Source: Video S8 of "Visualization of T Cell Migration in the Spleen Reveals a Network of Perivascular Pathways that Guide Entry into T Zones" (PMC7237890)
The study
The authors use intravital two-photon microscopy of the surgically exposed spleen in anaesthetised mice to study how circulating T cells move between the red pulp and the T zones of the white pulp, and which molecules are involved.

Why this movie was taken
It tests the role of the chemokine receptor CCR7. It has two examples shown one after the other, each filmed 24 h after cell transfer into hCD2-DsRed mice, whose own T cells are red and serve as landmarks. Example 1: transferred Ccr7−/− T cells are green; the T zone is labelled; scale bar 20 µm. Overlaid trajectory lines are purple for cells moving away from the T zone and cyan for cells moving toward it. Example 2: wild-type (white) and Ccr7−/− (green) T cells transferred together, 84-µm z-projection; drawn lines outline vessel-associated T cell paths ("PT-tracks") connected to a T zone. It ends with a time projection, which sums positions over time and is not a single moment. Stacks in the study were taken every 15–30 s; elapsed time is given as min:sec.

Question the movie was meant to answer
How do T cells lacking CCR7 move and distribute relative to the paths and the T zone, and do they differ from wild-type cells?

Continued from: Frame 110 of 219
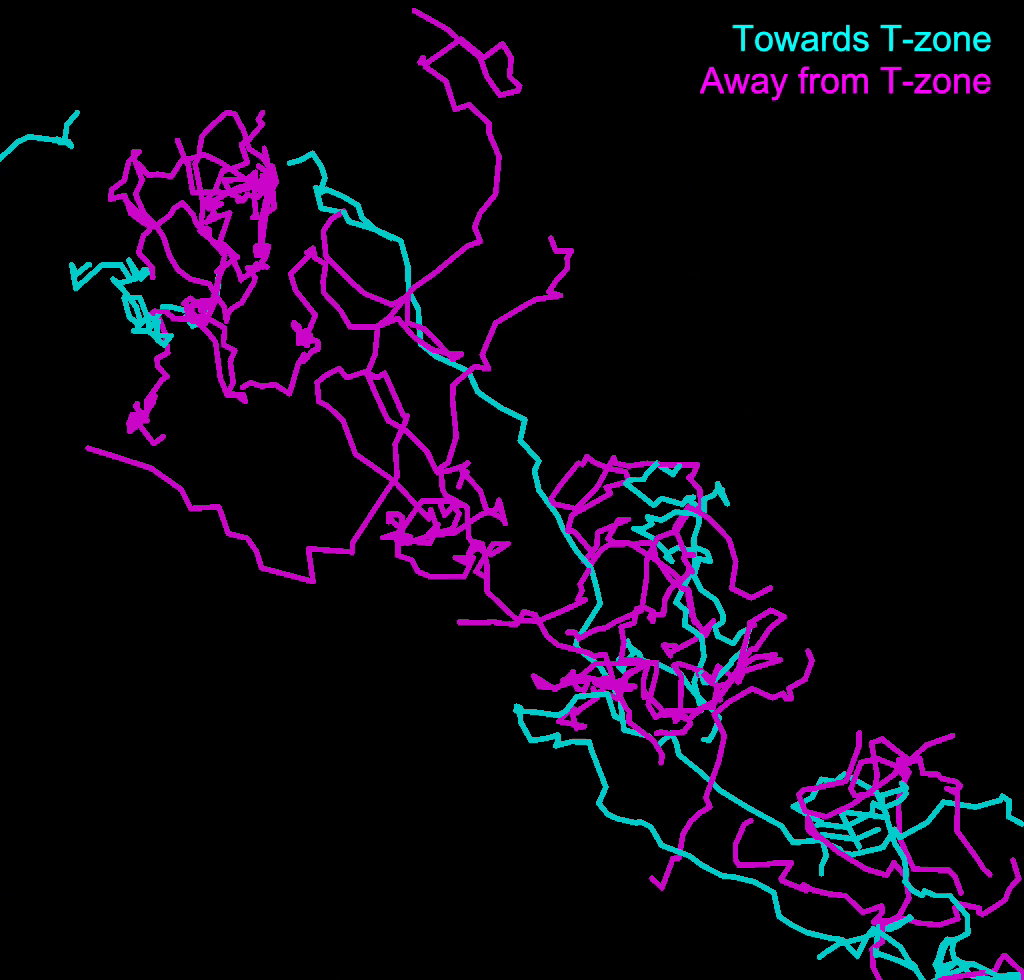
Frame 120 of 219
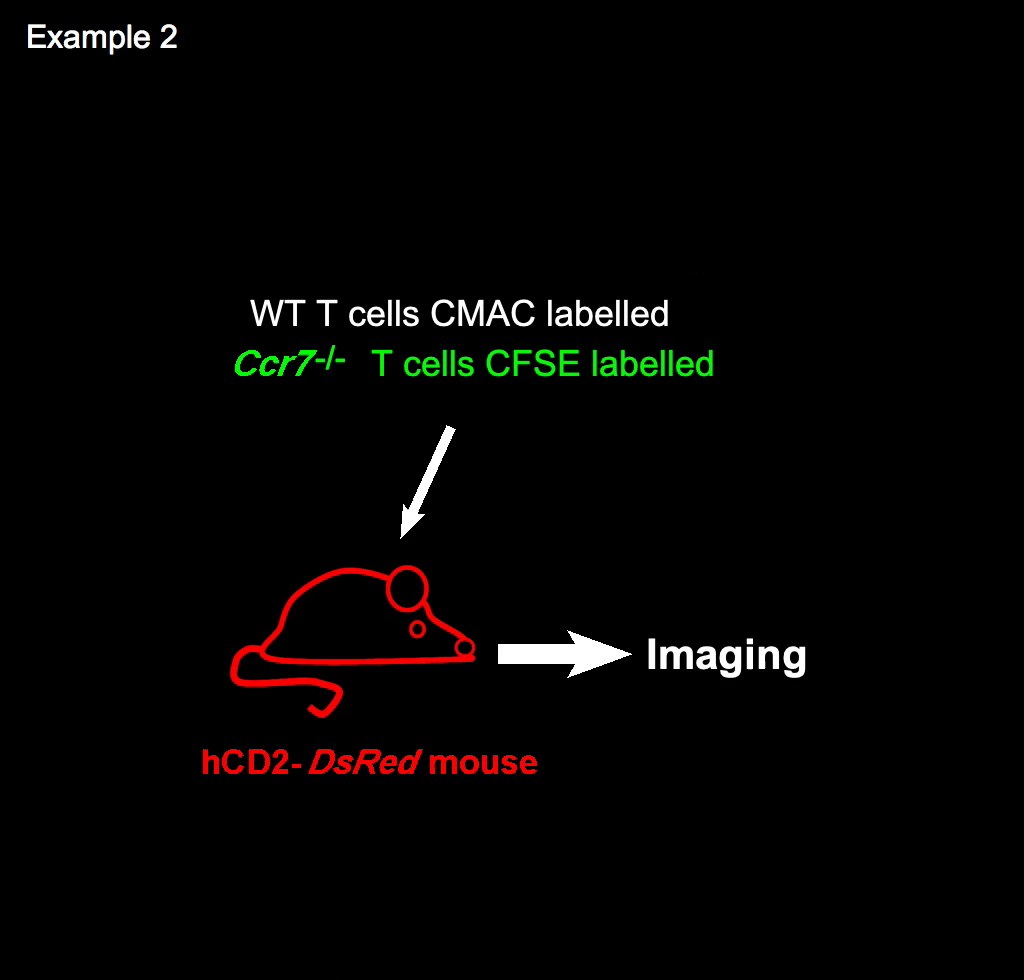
No cells are shown here: this schematic introduces the second example, which supplies the wild-type comparison missing from the first. Wild-type T cells carrying CMAC and Ccr7−/− T cells carrying CFSE go into the same hCD2-DsRed mouse, so both populations meet the same blood flow, path scaffold and chemokines for the same 24 h. That removes the mismatch with long-resident host cells, and a difference between the transferred populations would probably reflect CCR7 itself, barring dye effects or differences between the donor cells. Both dyes label the cell's contents, so they report a cell's origin, not its activation or receptor use.

If CCR7 supplies inward bias or retention, wild-type cells should be enriched in the T zone and Ccr7−/− cells relatively enriched on the paths or in the red pulp. Similar distributions would instead suggest that the turning and outward tracks seen earlier are ordinary T cell behaviour. Position alone will not separate failed entry from early exit.

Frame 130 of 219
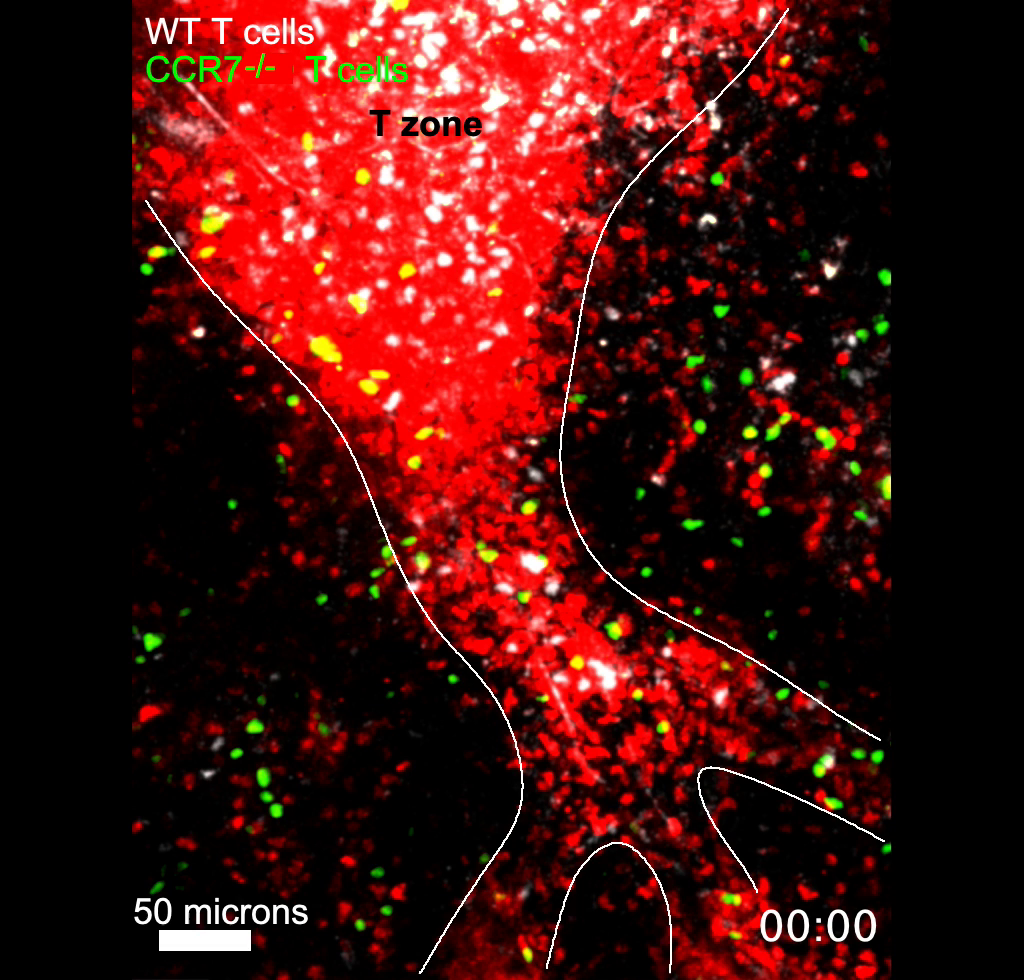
With both populations in one spleen, T cells sort by CCR7 status: wild-type cells are concentrated in the T zone, while Ccr7−/− cells predominate in the red pulp on either side. Because they shared the same host for 24 h, this supports a role for CCR7 in T zone accumulation more directly than the first example could.

The separation is incomplete. A minority of Ccr7−/− cells overlie the T zone, several near its margin and where it narrows into the path, while wild-type cells fill its interior. Some may be above or below it, since the view projects 84 µm of depth. Both populations also occupy the outlined, branching path, so reaching it probably does not require CCR7; the deficit seems to lie in entering the T zone, staying there, or both.

This is the 00:00 time point, so it shows where cells have accumulated, not how they move. Some fine pale strands are probably collagen fibres rather than wild-type cells.

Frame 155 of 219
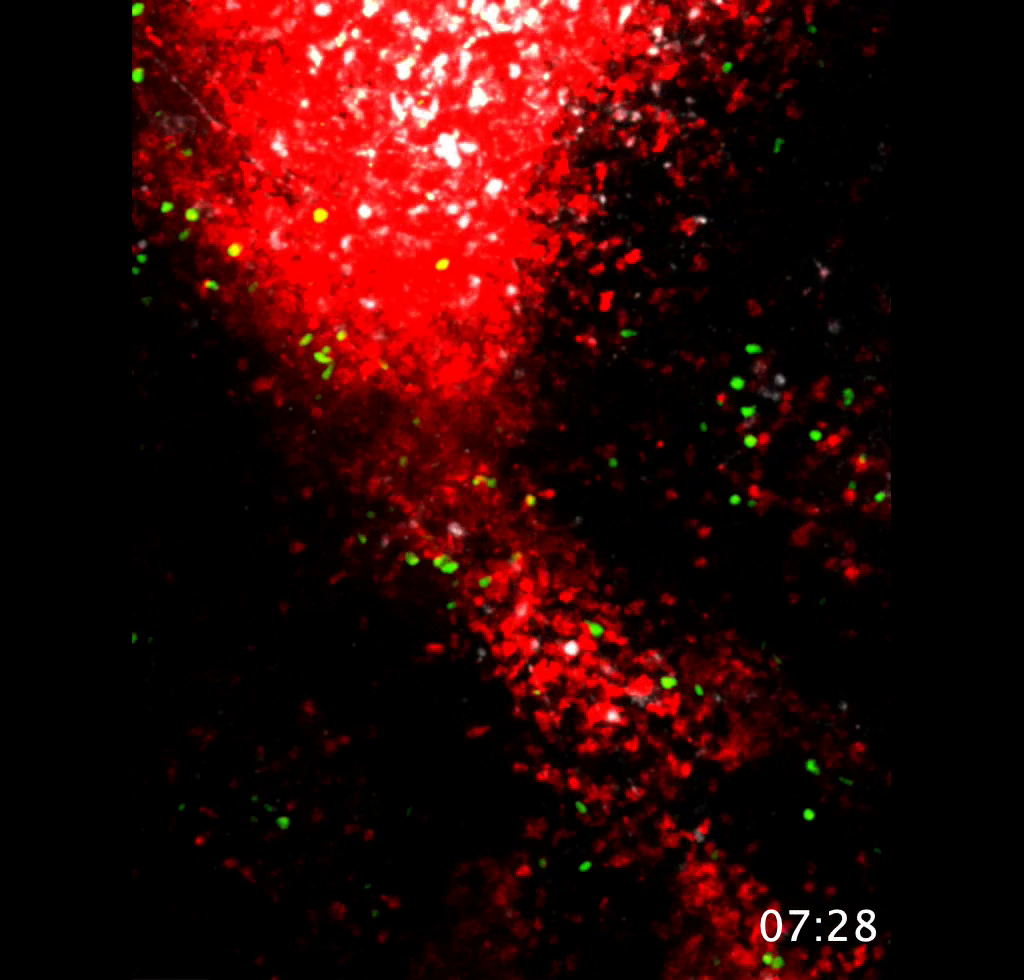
Ccr7−/− T cells remain on the path and at the T zone edge without accumulating inside, while wild-type cells still fill its interior. The sorting is therefore stable over these minutes. It persists while cells move, as expected if CCR7 sustains a steady difference in entry or retention.

Behaviour differs by place. Ccr7−/− cells along the upper path keep changing position. Farther out, one apparently stays beside a wild-type cell from about 02:00, stretching by 03:44 and becoming compact by 07:28, so both genotypes can linger there. A small row of Ccr7−/− cells in the red pulp holds almost the same spacing after 01:52, probably adhering there rather than drifting with blood.

Fewer Ccr7−/− cells overlie the T zone by the end, which could mean they left. However, host and wild-type signal on the path and in the red pulp also falls steadily over the first two minutes or so and then partly recovers, suggesting that less depth is shown or in focus. No net inward flow of either genotype is evident.

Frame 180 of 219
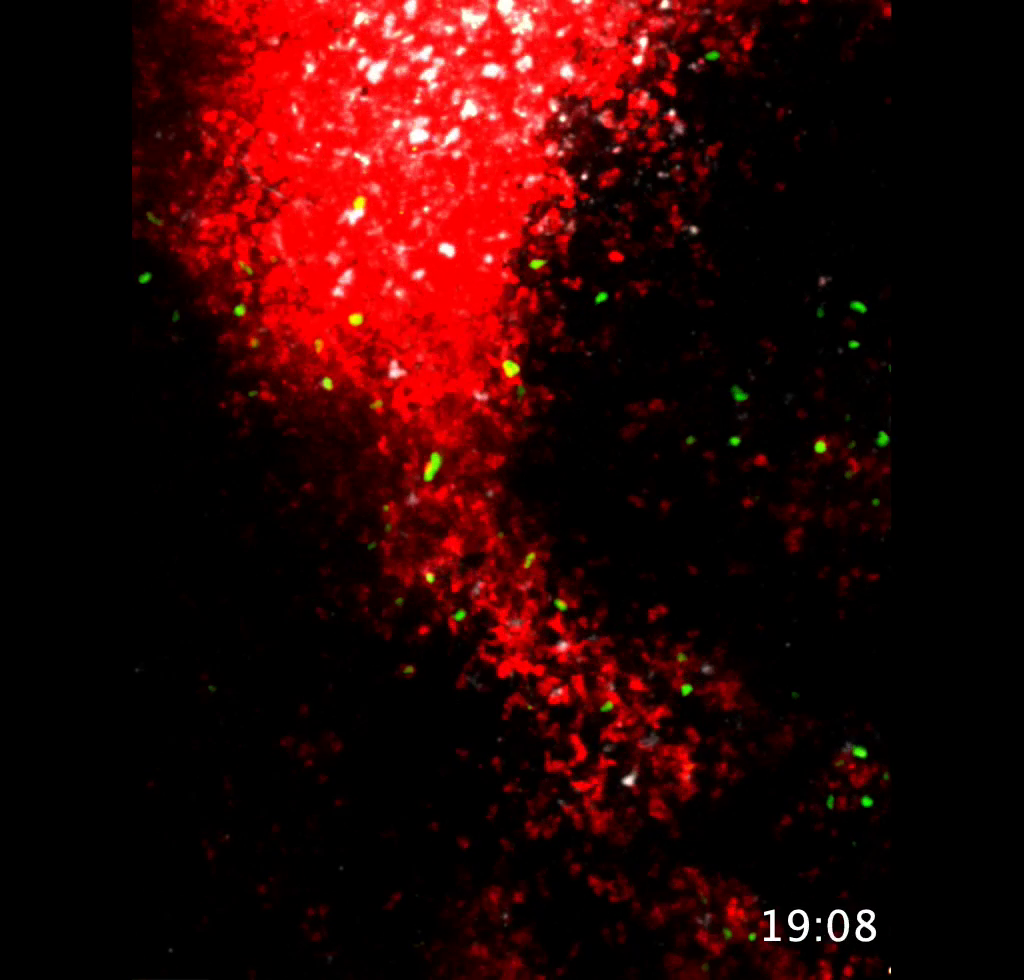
Ccr7−/− T cells keep crawling through the path and along the T zone border without building up inside, while wild-type cells still fill the interior. The sorting thus holds as cells move. A loose cluster of Ccr7−/− cells high on the path at 09:20 disperses by about 13:00. From 15:24 one or two of them, elongated along the path's axis, occupy the neck where it meets the T zone, showing little clear advance by 19:08. They can get close without CCR7; what probably fails is moving in efficiently or staying.

I suggested earlier that Ccr7−/− cells might have left the T zone, but many reappear along its margin at 09:20 and again by 17:16 as host signal also brightens, so changing imaging depth explains that loss better. The red-pulp row I called adherent loosens by about 11:00, so any arrest was temporary.

Wild-type cells on the path are too few to show inward bias; one bright cell farther out may even drift outward after 13:04.

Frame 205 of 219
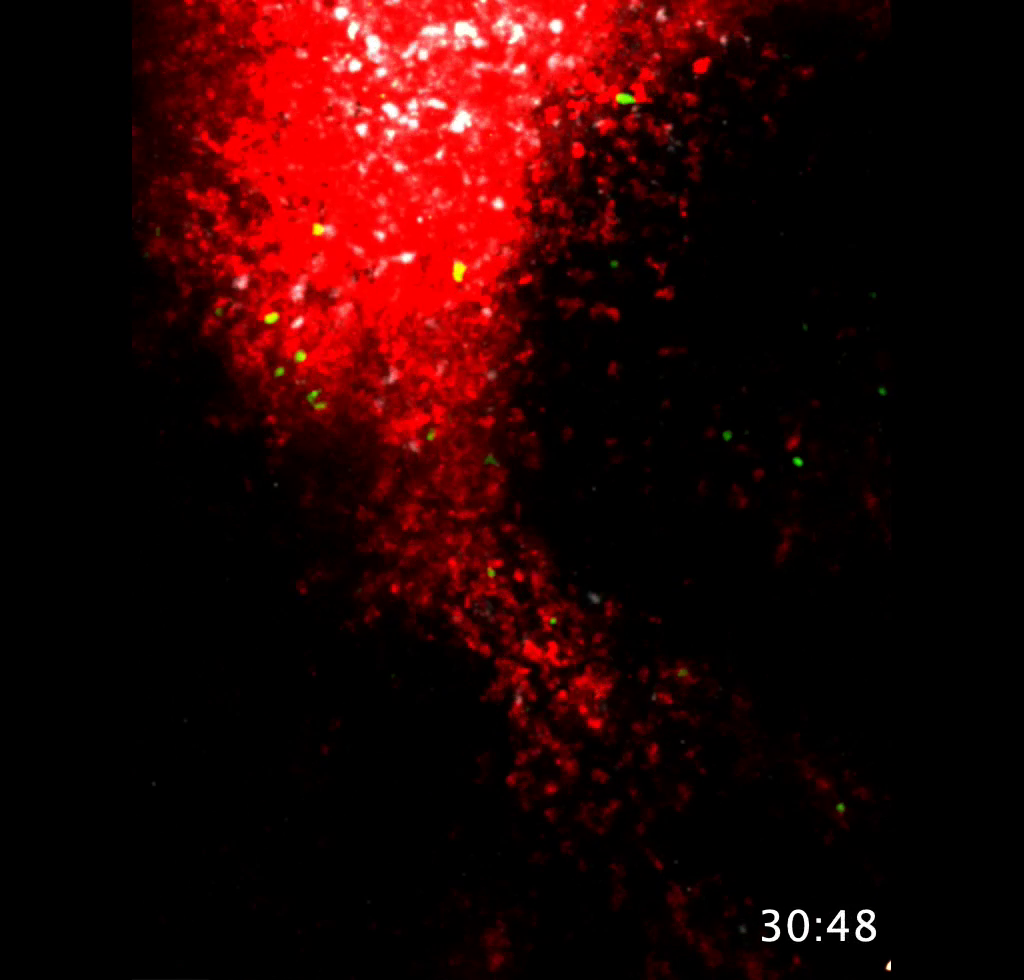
Ccr7−/− T cells cross the T zone border in both directions while wild-type cells hold the interior, so the genotypes stay sorted for about 30 minutes even as individual cells trade places. Mutant cells repeatedly line the lower border, and several are still strung along it at 30:48.

From about 24:40 to 30:48 one mutant cell comes in over the red-pulp flank and advances roughly 40 µm, about five cell widths, into the T zone. A second probably moves in from the opposite border and reaches a similar or greater depth before fading from view near 28:30. Two others go the opposite way: one lying about 40 µm inside at 20:30 reaches the border by 30:48, and another drifts out along the lower side. This exchange would fit cells crossing without CCR7 but lacking the inward bias or retention that lets them accumulate, although overlap in depth could mimic each move. The elongated cell in the neck fades almost in place by about 21:00, and its entry is not seen.

Cells on the path and in the red pulp thin after about 24:45, partly return near 27:30 and thin again. Host and both transferred populations change together, so this probably reflects focus or depth rather than departure.

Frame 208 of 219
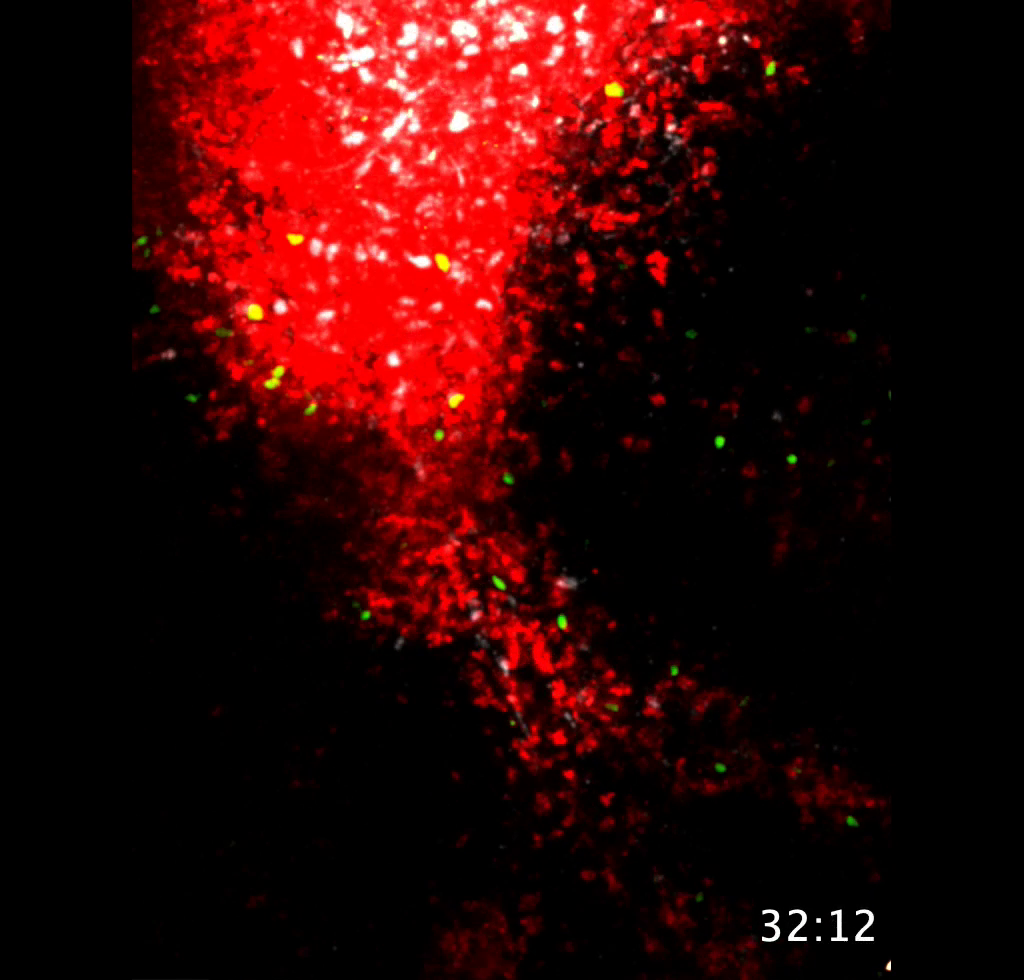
The sorting by CCR7 status is unchanged: wild-type cells hold the T zone interior, while Ccr7−/− cells sit mostly along its border, on the path and in the red pulp. Over these 84 s the mutant cells barely relocate. Two remain well inside the host-packed T zone, and the one that came in over the red-pulp flank edges about 10 µm deeper, so entry without CCR7 need not be followed by immediate exit, although overlap in depth still applies. The row along the lower border stays put, with two cells drawing close together. At the neck, one mutant cell shifts slightly outward along the margin and then stalls.

Mutant cells at the T zone's tip and on the path brighten almost in place, along with host and wild-type cells, so they have probably returned to view rather than arrived. This supports my reading that the thinning after about 24:45 came from depth or focus. The interval is too short to show a directional bias.

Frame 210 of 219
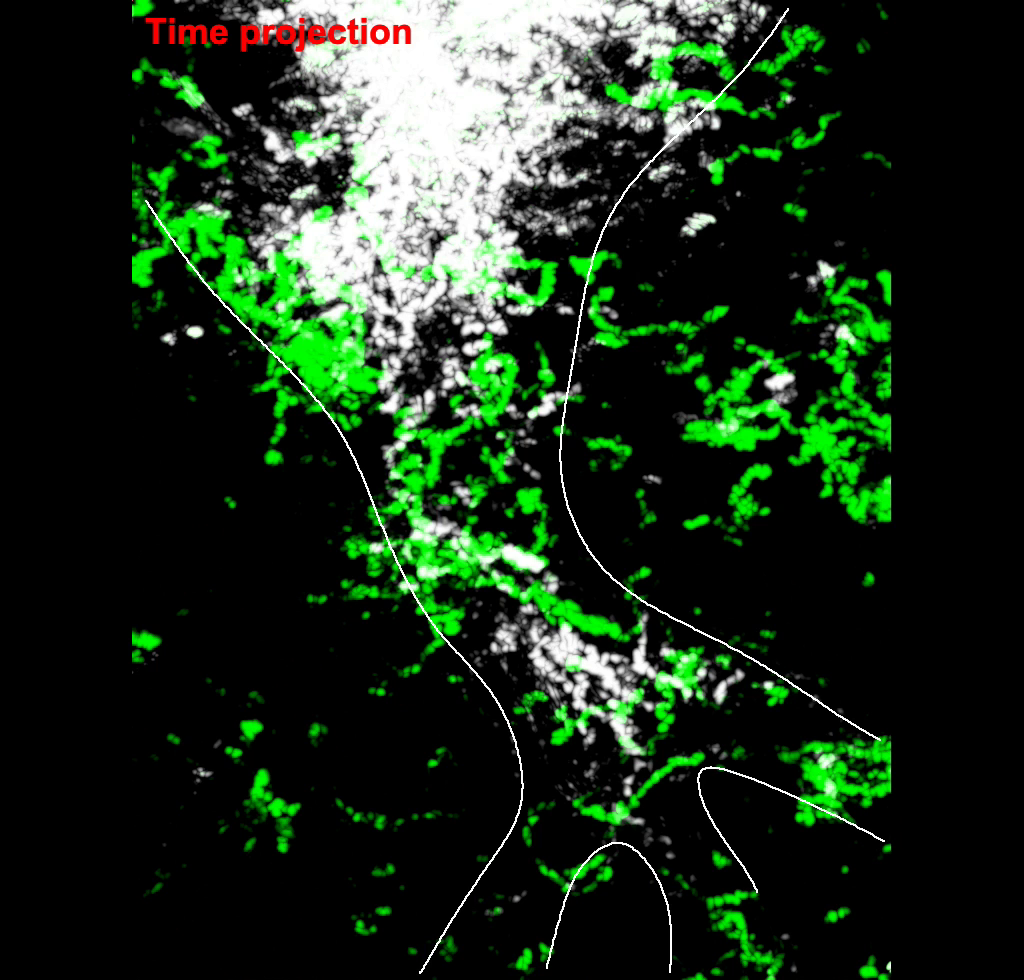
Summed over the whole second example, the movements of the two genotypes occupy different but overlapping territories. Wild-type cells fill the T zone core with nearly continuous trails, while Ccr7−/− trails form a dense band along one flank, thread the neck and path, and tangle in the red pulp. The mutant cells' border patrol was therefore sustained. Few mutant trails show in the core, but the wild-type signal hides some: the cell I followed inward from the red-pulp flank leaves a clear trail at the edge that is largely lost under wild-type signal farther in. The projection therefore understates how far mutant cells penetrate.

Several mutant trails run lengthwise along the path and one follows its fork, whereas many in the red pulp coil locally. Others cross the outlined margin, so the path probably guides crawling without confining it. Wild-type trails also form a patch on the path, more use than I inferred from the few cells visible at any moment.

This fits CCR7 acting mainly at T zone entry or retention rather than path access. The projection removes direction and order, so it cannot separate those two or show inward bias.

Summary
T cells reach the spleen's T zone from the blood-filled red pulp, partly by crawling along branching, probably vessel-associated paths. CCR7 senses CCL19 and CCL21, which T zone reticular cells of the spleen produce [PMC6465367].

In example 1, Ccr7−/− cells crawled among host T cells on such a path, stalling, turning and reversing. One tracked cell crossed the path by 09:00 and ran outward until 17:30. Another shuttled until about 16:00, then ran inward about 135 µm by 29:30, at roughly 10 µm per minute, ending some 30 µm short of the T zone tip. The collected tracks show both headings, more of them outward.

In example 2, wild-type cells already filled the T zone interior at 00:00, while Ccr7−/− cells favoured its border, the path and the red pulp. At 00:28 about 70% of the wild-type cells I could detect overlay the T zone, against about 20% of mutant cells. This sorting held for about 30 minutes although cells kept moving. A few mutant cells apparently crossed the T zone border inward and others outward. Motility and path guidance therefore seem largely separable from CCR7, which probably supplies inward bias, retention or both.

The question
The movie answers this partly. Distribution is clear: sharing one host, wild-type cells concentrate in the T zone, whereas Ccr7−/− cells accumulate along its edge, on paths and in the red pulp (frames 130–208; summed in frame 210). Mutant cells still crawl along paths in both directions, with more tracks classed as outward (frames 54–110).

Whether this movement differs from wild type is not settled. Example 1 has no wild-type tracks, example 2 shows few wild-type cells on the path at any moment, and its projection removes direction. Apparent border crossings both ways (frames 180–205) suggest that entry is possible without CCR7, but they cannot show whether entry is rarer or exit faster than normal. Overlap in depth leaves individual crossings uncertain, and the depth or focus of example 2 drifts.

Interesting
1. Ccr7−/− trails form a dense band along one flank of the T zone (frame 210). Another attractant or adhesive stroma could hold cells there, or this could be where they arrive or are turned back. The band is clear, its cause a guess, and one field may not be typical. Staining that border for stroma, B cells and CXCL12, or blocking CXCR4, would test this.

2. One Ccr7−/− cell ran persistently inward along the path (about 16:00–29:30; frames 82–109). Chance, scaffold guidance or another receptor could explain it. I am confident of the run, but it was not seen to enter the T zone. Comparing run lengths and headings with co-transferred wild-type cells, with and without Gαi inhibition by pertussis toxin, would help.

3. Many Ccr7−/− cells coil locally in the red pulp (frame 210), and one row held its spacing for minutes before loosening. Local adhesion or confinement could delay cells there; T cells in the red pulp were also largely immotile in another intravital study [PMC13721799]. Confidence is moderate, because wild-type cells are too sparse there to compare. Integrin blockade with labelled vessels and macrophages would test it.

